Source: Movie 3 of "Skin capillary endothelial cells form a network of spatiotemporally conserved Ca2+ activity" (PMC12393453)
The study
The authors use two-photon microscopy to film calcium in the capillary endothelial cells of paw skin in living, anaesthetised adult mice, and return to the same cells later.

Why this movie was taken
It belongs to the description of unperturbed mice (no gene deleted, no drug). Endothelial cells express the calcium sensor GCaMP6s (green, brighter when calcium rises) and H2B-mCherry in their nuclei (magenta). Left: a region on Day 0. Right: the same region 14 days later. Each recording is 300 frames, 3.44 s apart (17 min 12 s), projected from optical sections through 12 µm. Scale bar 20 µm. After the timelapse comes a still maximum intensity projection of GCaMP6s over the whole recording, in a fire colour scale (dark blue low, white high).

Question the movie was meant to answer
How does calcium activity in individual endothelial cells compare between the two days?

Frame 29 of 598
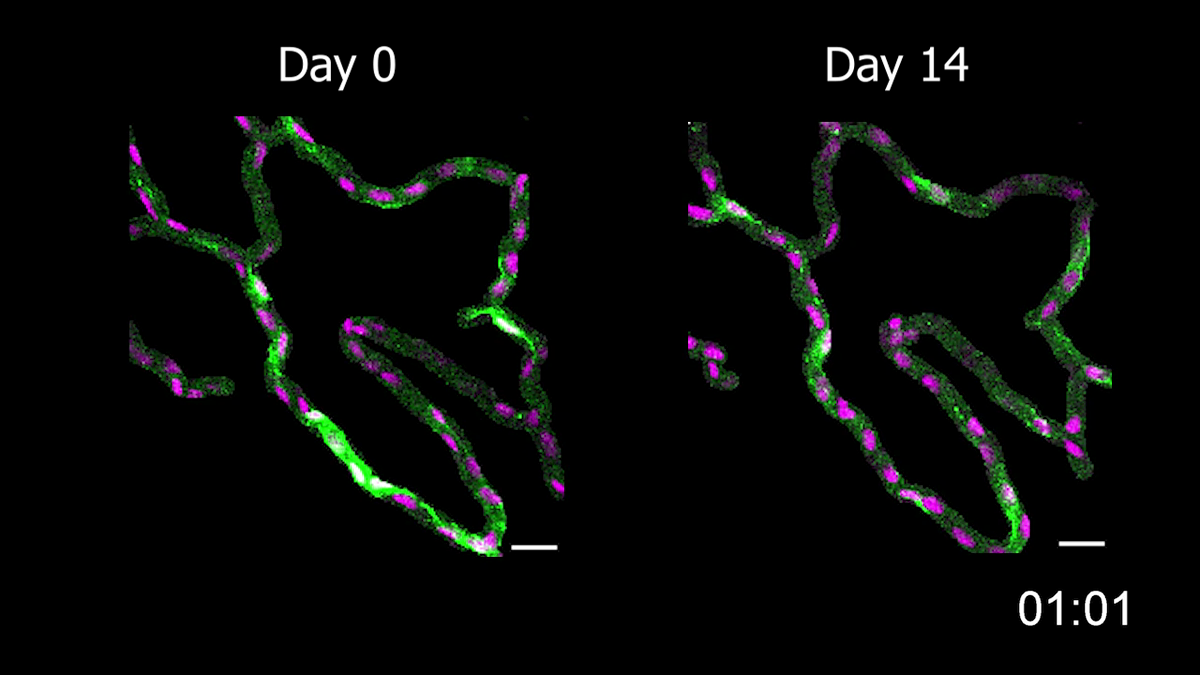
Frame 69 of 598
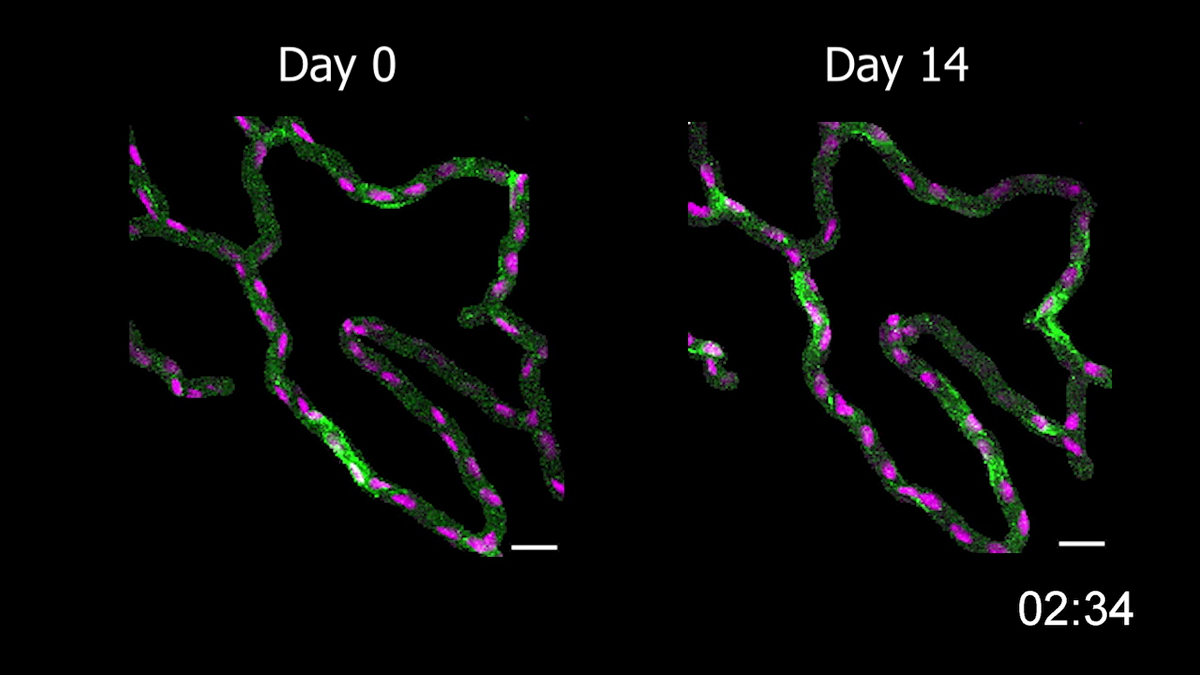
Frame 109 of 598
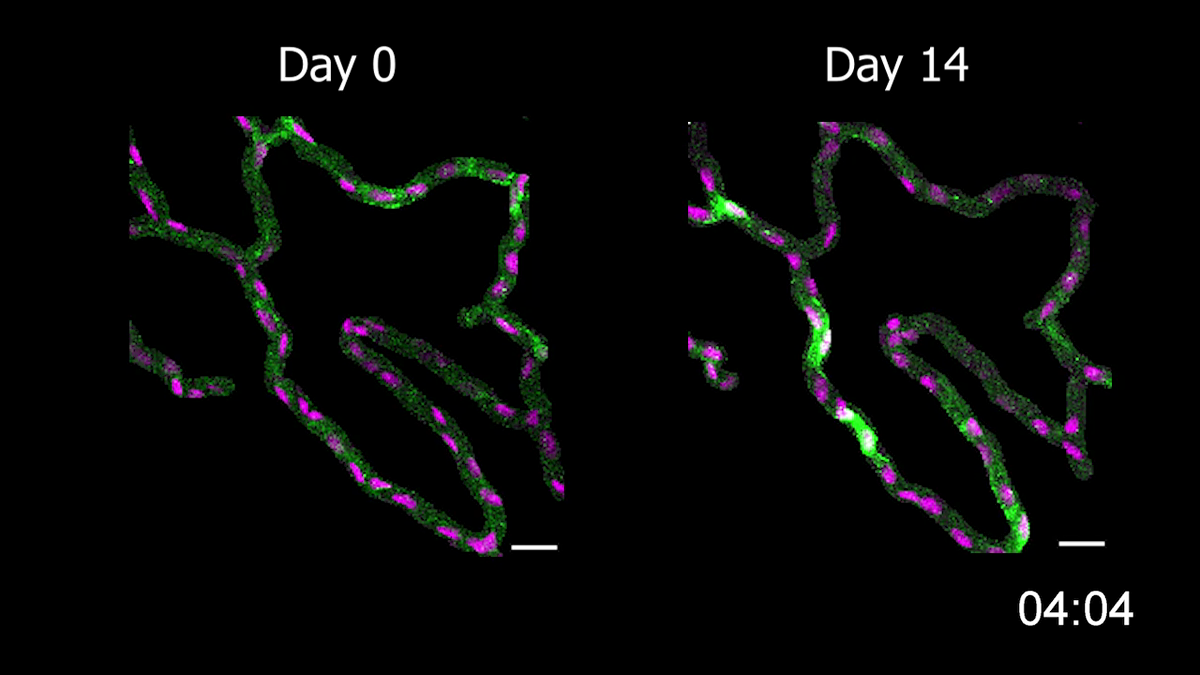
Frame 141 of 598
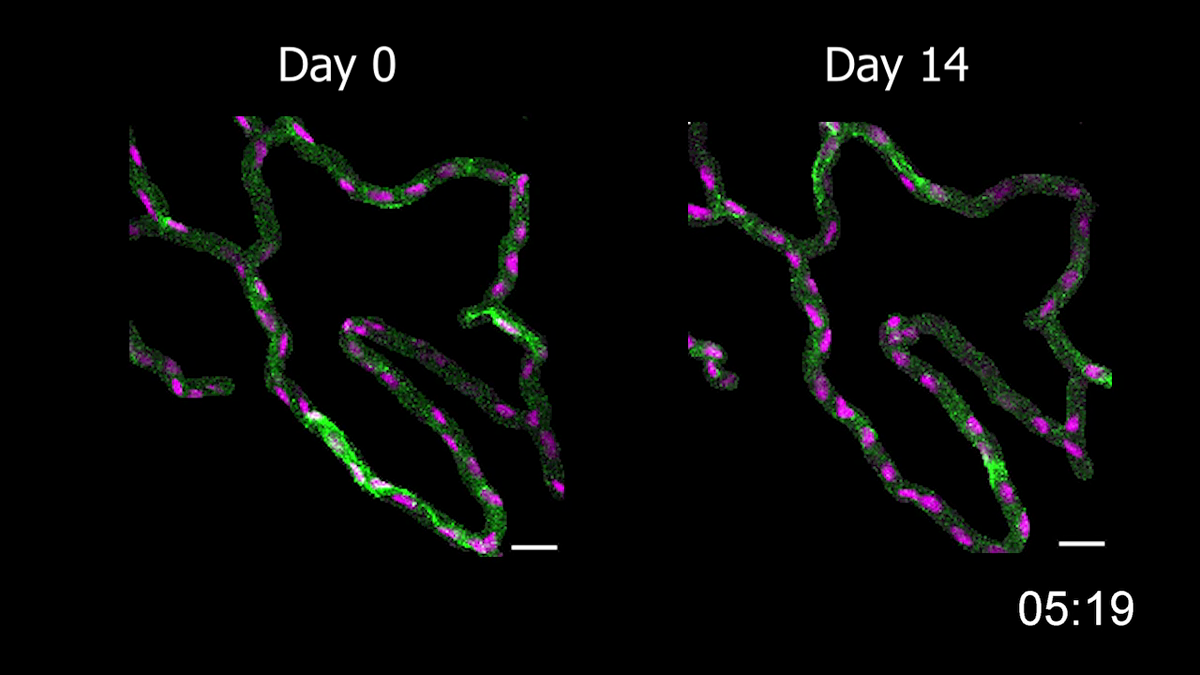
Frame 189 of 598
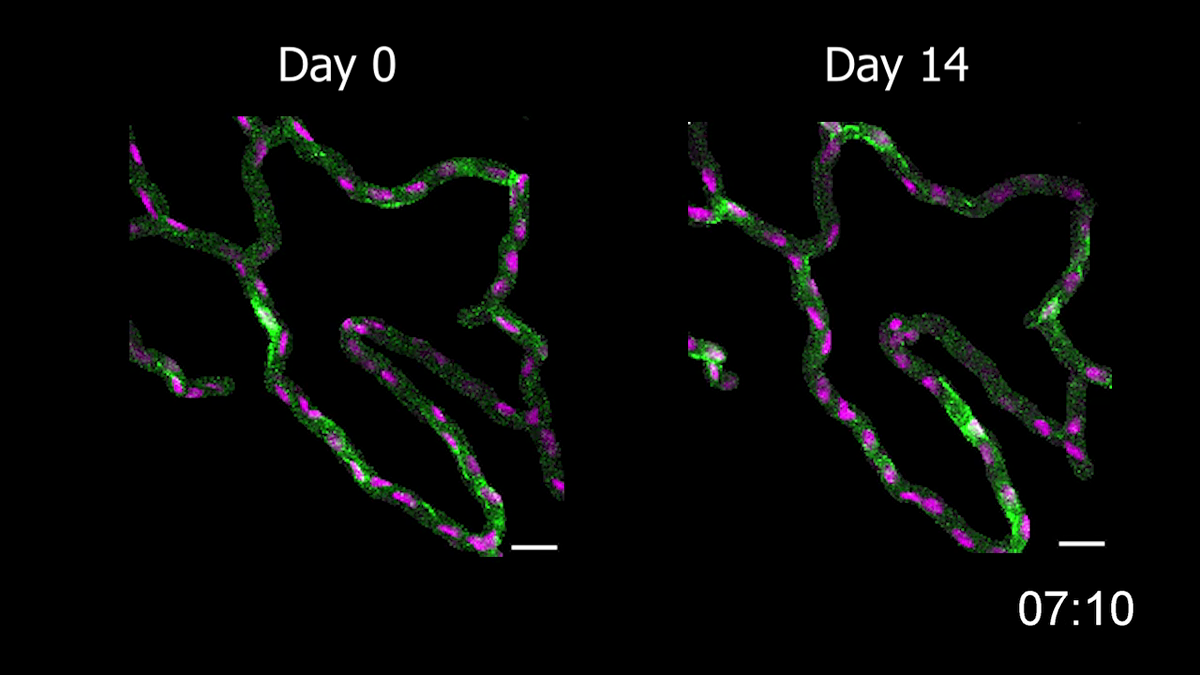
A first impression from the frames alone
Minutes-long group elevations look similar on the two days although different cells carry them. Each day shows one outstanding elevation that involves adjoining cells with about four or more nuclei. Each is recruited stepwise over roughly half a minute, lasts a little over two minutes, and shrinks toward part of the group before ending. The same cells otherwise fire transients of seconds. Inference: the long event may be a stereotyped state of a small coupled group, such as store release followed by calcium entry with a common shut-off, which different neighbourhoods can enter. With one clear example per day the similarity may be chance, and display clipping could hide fast repeats.

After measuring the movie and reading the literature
Minutes-long shared calcium rises in normal capillary cells
In an undisturbed mouse, a short row of neighbouring capillary cells once per recording stayed high in calcium for about two and a half minutes, in different cells two weeks apart, but other recordings show no separate class of such long episodes, so the match between days may be chance.

What could not be tested comes first. The display is clipped, so plateau shape is unreliable; flow and mural cells are not visible; and each day was recorded once. The cause of these events is therefore open.

The observation itself holds in 2 of 2 events. On Day 0 about 105 µm of capillary brightened in two steps (21-24 s, then 38-41 s); its core stayed high for 144-175 s and the event retreated from the lower end upwards. On Day 14 another stretch rose from 736 to 777 s, including cells past the junction; its core stayed high for 138-162 s and flanking cells stopped earlier. Core cells pass at thresholds from 1.4 to 2.0, with durations changing; the flanks do not. Day 14 also holds a smaller long elevation in the same stretch at the start of the recording.

The reading as one stereotyped state is not supported. Endings spread over 107 s and 66 s, and the order differs between days. Across eight unperturbed panels, 2072 runs form a continuously falling distribution, as do 1490 runs without Movie 3. Twenty-seven joint elevations of three or more nuclei have half-durations from 31 to 437 s. Index-sized events appear in 3 of 4 other movies with unperturbed panels. The tail is thin, and 13 of 27 uncensored runs above 100 s come from one panel, so a rare long class is not ruled out.

Sharing between neighbours is real but not general. Most long runs, 103 of 170, have no active neighbour. With regions that do not touch, overlap exceeds chance in 5 of 8 panels; on Day 0 of Movie 3 it comes entirely from the index event. My explanation is that these are large examples from a broad tail, and that their similar length is chance. Local coupling or a shared input may prolong them; this is inferred. The paper's flow data speak against a flow cause in control mice.

The paper gives the statistics: clusters to 12 cells, events to 134 s, durations that change per cell but not per population after 14 days. Its Fig. S1E plots a joint elevation of about 100 s in roughly six control cells, without comment. Its statement that control clusters are active together only for a few frames has a firm exception on Day 0 (43 frames); Day 14 gives 33 or 10 frames depending on assumed black level. What is left as new is this description and that exception. Whether Cx43 loss stops such episodes ending is untested.

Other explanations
(1) Stereotyped state of a coupled group with common shut-off, about 10%. For: core durations 144-175 vs 138-162 s (n=2). Against: ends spread over 107 s and 66 s; first-recruited cells end first on Day 0 but late on Day 14; different shapes (clipped, so weak); continuous pooled durations. Store-operated or Piezo1 entry untested; nifedipine had no effect on average duration in control mice (Fig. 3E, F).
(2) Common drive from outside (flow, leukocyte, pericyte, nerve), about 15%. For: three pieces past the junction rise at the same frame, 777 s. Against the flow version: the paper finds no correlation of Ca2+ events with local flow in 45 control vessels, 148 events, including those over 16 s (Fig. 4C). Not tested for these events.
(3) Slow cell-to-cell spread: one possible mechanism of the leading reading; apparent 2.7 µm/s (Day 14), 4.6 µm/s (Day 0), but stepwise.
(4) Overlapping brief transients hidden by clipping, about 8% as a full account: transients ride on the Day 0 tail and a Day 14 flank; core cells do not return to baseline.
(5) Movement or focus, about 2%.

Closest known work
Nearest: PMC12393453 (source, opened): same data, with cluster sizes, durations to 134 s, durations not kept by cell but kept by population; Fig. S1E plots such a joint elevation. Left as new: a description and timing of two minutes-long joint events, and one clear exception to 'only a few frames'.
PMC9170162 (opened, passages): correlated Ca2+ in clusters of endothelial cells in intact arteries; ex vivo, no revisits, no minutes-long capillary event in passages read.
Seen only as search openings, not opened: PMC4836367 (clusters responding to acetylcholine), PMC12243451 (IP3-evoked cell-to-cell spread), PMC13738708 (injury wavefront). All evoked.
Five searches found no spontaneous minutes-long group event in skin capillaries; search covers titles and abstracts only.

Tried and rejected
Distinct long class: no second mode with Movie 3 (2072 runs) or without it (1490 runs), though the tail is thin. Common shut-off and fixed ending order: rejected on 2 of 2 events. General neighbour sharing: first test significant in 7 of 8 panels, but only 5 of 8 when touching ROIs are excluded, and on Day 0 of Movie 3 due to the index event alone. Movement: rejected. Skipped cell at the Day 14 junction: quiet stretch about 9 µm, too short to tell. Paper's event rule on display movies: counts change several-fold with assumed black level, so rates and control-versus-knockout comparison dropped; always-bright knockout cells also lack a low baseline. Correction to my first draft: I had written that no other movie repeats the pattern; Movie 1 (5 nuclei, 110 s) and Movie 6 pre-DMSO (5 nuclei, 138 s) are similar.

